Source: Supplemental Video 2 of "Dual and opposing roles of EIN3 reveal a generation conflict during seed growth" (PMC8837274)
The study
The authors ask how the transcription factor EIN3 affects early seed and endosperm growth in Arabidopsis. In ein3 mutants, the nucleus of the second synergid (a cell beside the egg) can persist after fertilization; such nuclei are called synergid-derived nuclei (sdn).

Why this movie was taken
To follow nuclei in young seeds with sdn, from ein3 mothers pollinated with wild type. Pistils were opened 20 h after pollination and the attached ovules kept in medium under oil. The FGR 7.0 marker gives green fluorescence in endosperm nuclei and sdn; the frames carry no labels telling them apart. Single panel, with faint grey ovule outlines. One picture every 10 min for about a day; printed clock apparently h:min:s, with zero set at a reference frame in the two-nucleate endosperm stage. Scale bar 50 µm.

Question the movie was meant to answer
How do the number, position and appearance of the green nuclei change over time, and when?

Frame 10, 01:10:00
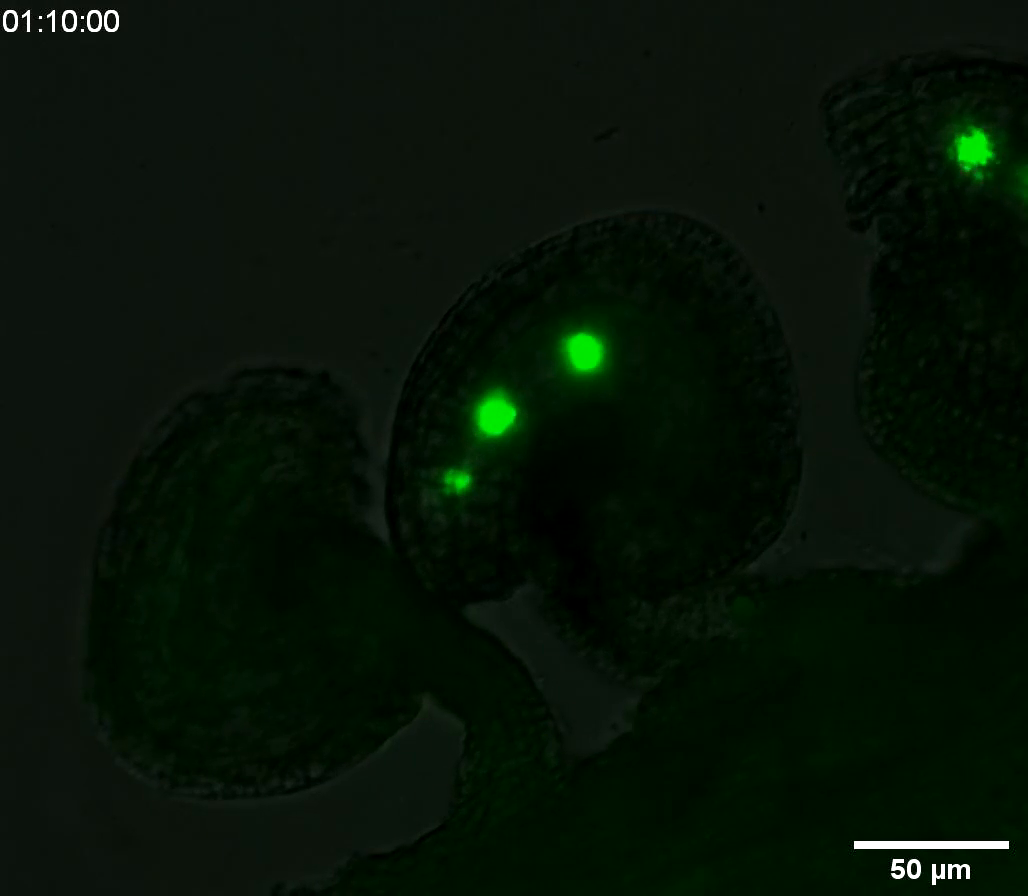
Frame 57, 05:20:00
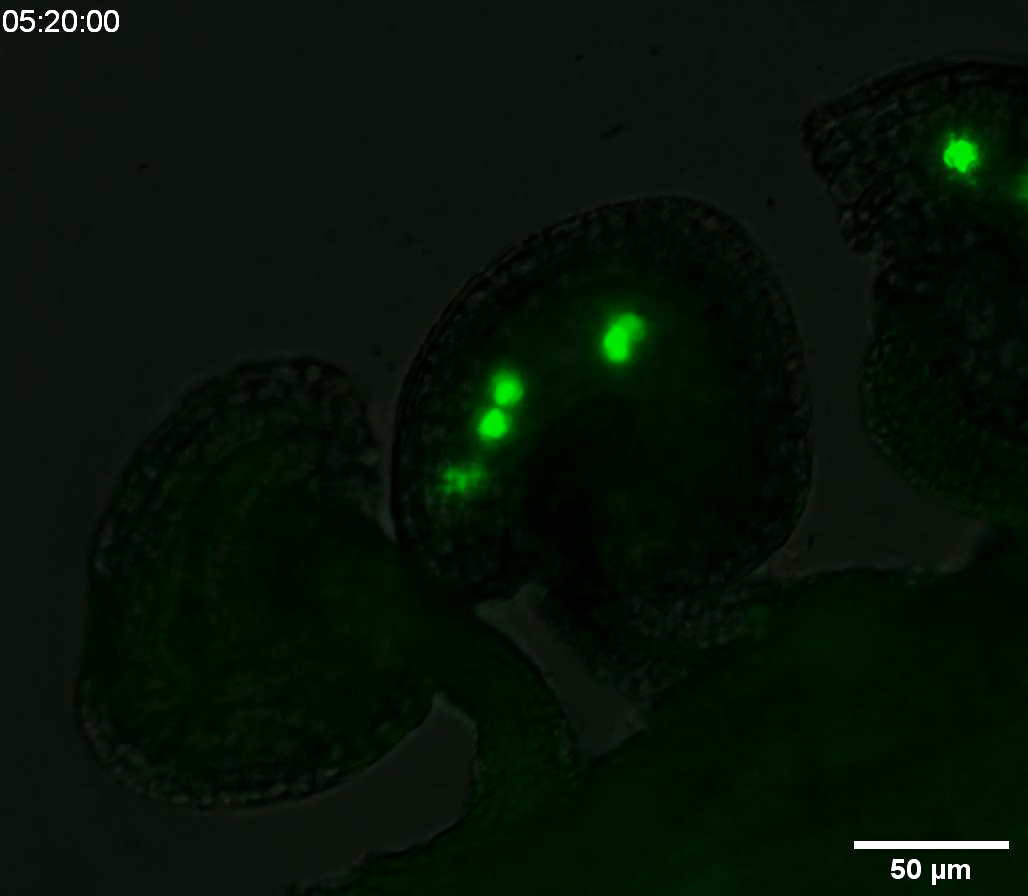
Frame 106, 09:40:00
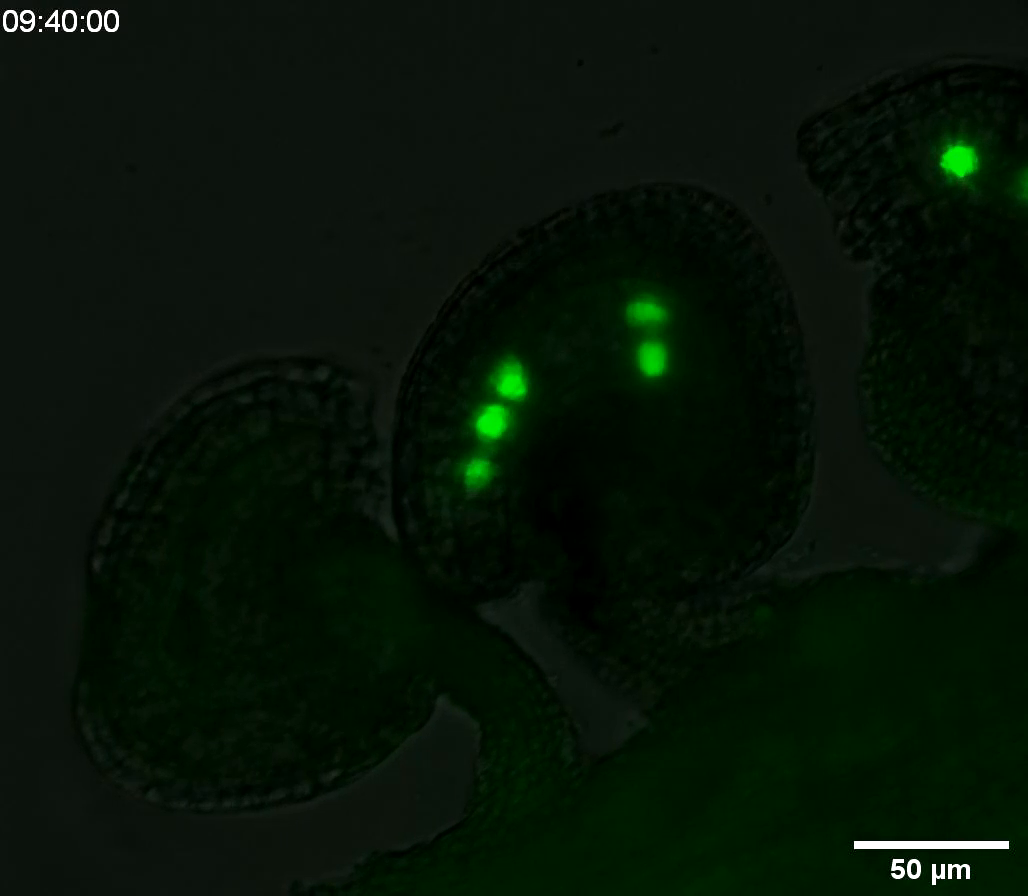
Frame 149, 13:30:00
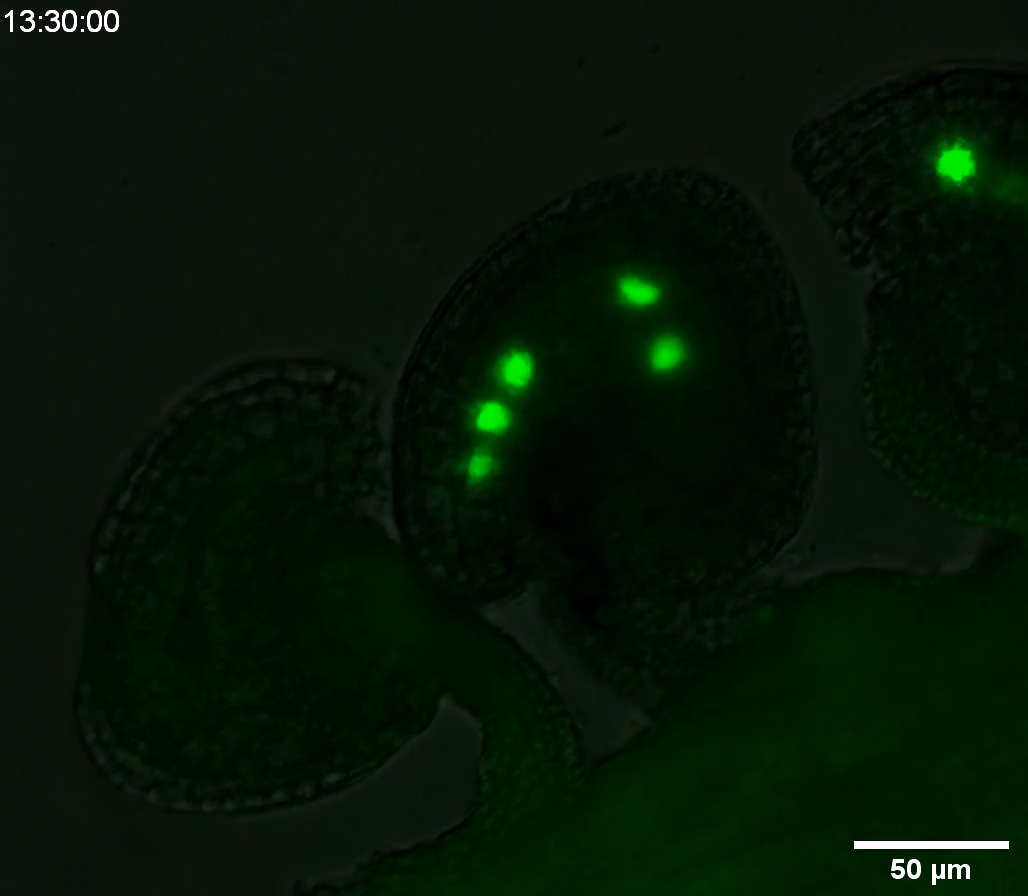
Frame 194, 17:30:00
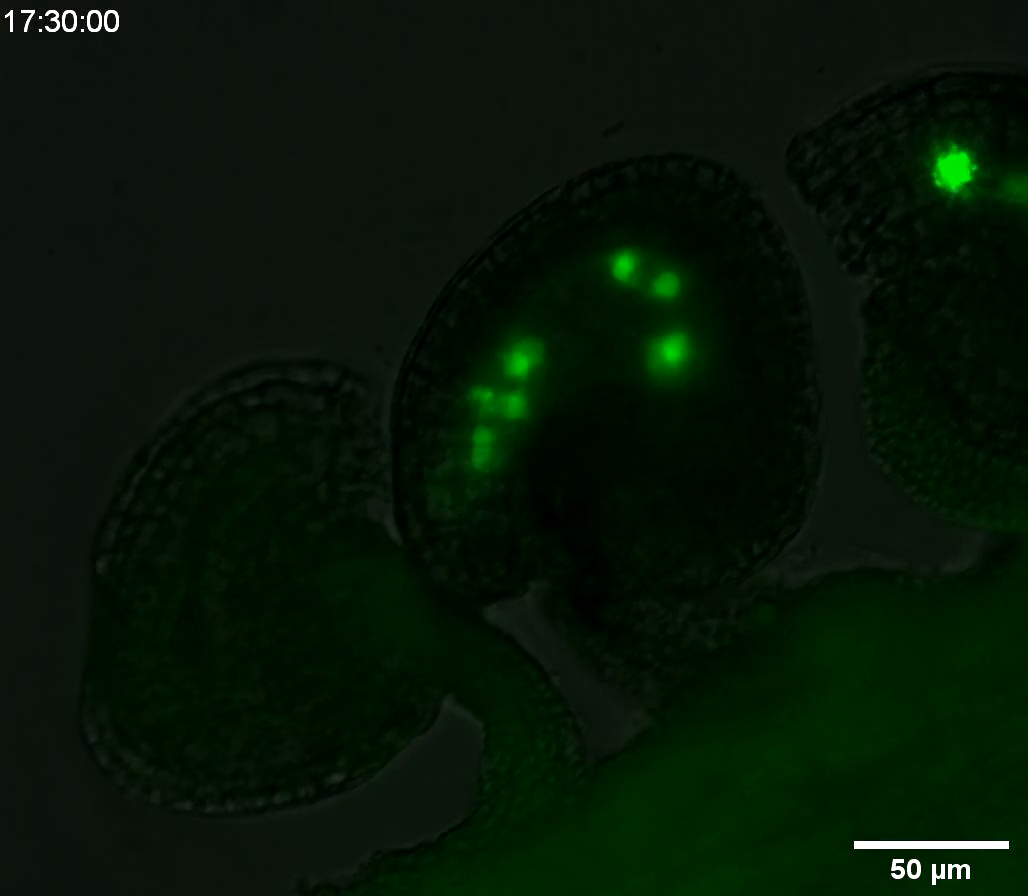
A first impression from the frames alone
The probable sdn disperses at both endosperm mitoses but looks doubled only after the second. Seen: the micropylar body loses compact FGR 7.0 signal with the endosperm nuclei at 01:40. It returns as one ragged body, disperses again by 15:30, and returns bilobed at about 17:10. Other work indicates that persisting synergid nuclei in ethylene-signalling mutants can enter endosperm-like cycles, so the coupling itself is plausible. The unusual part is a first round with no visible doubling. Inference: its envelope opened in response to shared mitotic cues before its DNA was ready to separate. That would give an abortive mitosis or restitution to higher ploidy, followed by a competent division. Overlap in depth could hide a first doubling.

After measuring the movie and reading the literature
Extra synergid nucleus opens twice, looks doubled once
In one mutant seed the leftover synergid nucleus loses its green signal in step with its endosperm neighbours at both rounds of division but is clearly two only after the second; the flat image cannot say whether the first division failed, because endosperm nuclei that certainly divided often look single too.

In ein3 mutants the second synergid's nucleus can survive fertilization and join the endosperm. Did this one open at both endosperm mitoses but double only after the second? The key tests of mechanism (depth, DNA content, spindle) cannot be run on this film, so only the sequence is settled, in one seed.

The sequence holds. In 2 of 2 rounds the sdn loses its compact signal in the same 10-minute step as its micropylar endosperm neighbours: 183 to 93 in round one, and 177 to 100 in round two, just after the chalazal pair. Local background is about 35, and added haze cannot dim a nucleus. Envelope opening is inferred from loss of the marker.

After round one the sdn returns as a bar 37-40 px long, against 24-26 before, then rounds up to 26-28. A fixed lobe rule finds two lobes in only 1 of 4 frames, then one lobe in 5 of 5. After round two the same rule finds two lobes in 5 of 5 frames, but only from about 19:30. Spacing rises from about 13 to 21 px, and the authors arrow both lobes as sdn.

'No visible doubling' does not mean 'no division'. Four endosperm nuclei certainly divided in the first round across the two films' central seeds, and only one of the four is two-lobed in every later frame tested. One reads single for about four hours, one pair merges again, and one never resolves and is as round as an undivided nucleus at frame 60. The paper itself arrows 6 of 8 endosperm nuclei in each seed. The ragged outline is partly optical, since endosperm nuclei under striped coat look ragged as well.

Evidence against hidden daughters remains. The micropylar endosperm pair next to the sdn resolved at once, and round two leaves two bodies rather than four. Published counts in ein3 also show lag: one sdn at the four-nucleate stage in about 31% of seeds, and four at the eight-nucleate stage in about 2%. In the stronger ein3-c1 allele four sdn reach about 35%, so lag is not a general rule.

The event is already in print: Fig. 1B shows this seed with one sdn, both dispersals and two sdn, and the text says the sdn follows the endosperm's division regime. Only the remark about round one is unaddressed, and its cause is open: hidden daughters about 50%, opening without division 25%, restitution 15%, other 10%.

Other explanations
1. Envelope opened without a division being attempted (for example unreplicated DNA), then a normal division: about 25%. For: 1 then 2 sdn; Fig. 1C has one sdn at the four-nucleate stage in about 31% of ein3 seeds and four sdn at the eight-nucleate stage in about 2%. Against: lengthening after round 1; in ein3-c1 four sdn reach about 35% at the eight-nucleate stage (Fig. S1F), so repeated divisions are common in that allele. Those are population counts of different seeds.
2. Abortive mitosis with restitution (first reader): about 15%. For: ragged, widened return. Against: raggedness is at least partly optical, since endosperm nuclei under the same kind of striped coat look ragged; brightness cannot stand for DNA; no spindle or ploidy test.
3. Intact sdn hidden by haze: under 5%; refuted by the one-step fall.
4. The final two lobes are one nucleus cut by a tissue shadow, or one lobe is an endosperm daughter: about 10%. Against: spacing grows and the authors mark both as sdn.
5. Bleaching or focus jump: unlikely. The neighbouring ovule's nucleus shows no dip at either dispersal, although its crop wanders with stage jitter.
Rivals 1, 2 and the leading explanation compete for round 1; 3-5 concern other steps, so the figures are not one sum.

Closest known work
PMC8837274 (opened, source): nearest. Same seed, both dispersals and one-to-two sdn in Fig. 1B, plus sdn counts per stage. Left over as new: only the remark that this sdn opened in round 1 without a stable visible pair, with no established cause. Völz et al. 2013, Dev Cell (not opened; not found in the searchable set; known as cited): sdn take on the endosperm cell cycle. PMC4160995 (opened at keyword passages): EIN3-dependent synergid degeneration; no sdn mitosis in those passages. PMC11953305 (opened at keyword passages): maize persistent-synergid death and fusion with endosperm; concerns elimination, not division. PMC6588315 (title and opening only): maize kinesin VKS1 in early endosperm mitoses.

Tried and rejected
Haze masking an intact sdn: rejected. Integrated brightness as a nuclear count: uninformative, importable pool. Texture match of the ragged bar to the dispersed-phase pattern: best 0.20-0.34 across pairs, against 0.65-0.75 for the tissue, so the bar is not simply a fixed shadow; this goes against a purely optical cause but does not prove daughters. Lobe count in the window meant for the upper micropylar endosperm nucleus in round 2 gave 2 bodies, most likely including a neighbour, so not used. The third chalazal endosperm body read 1 lobe in 5 of 5 frames after round 2. Red channel as transmitted light: too dim near the sdn. Second mmc2 ovule: only a diffuse micropylar patch, not usable as an sdn repeat. Seven literature searches gave no report of sdn restitution among the titles and openings shown; open-access titles and abstracts only. My first draft put restitution at 20% and counted rounding-up as stronger evidence against hidden daughters; the control test in a check lowered both.

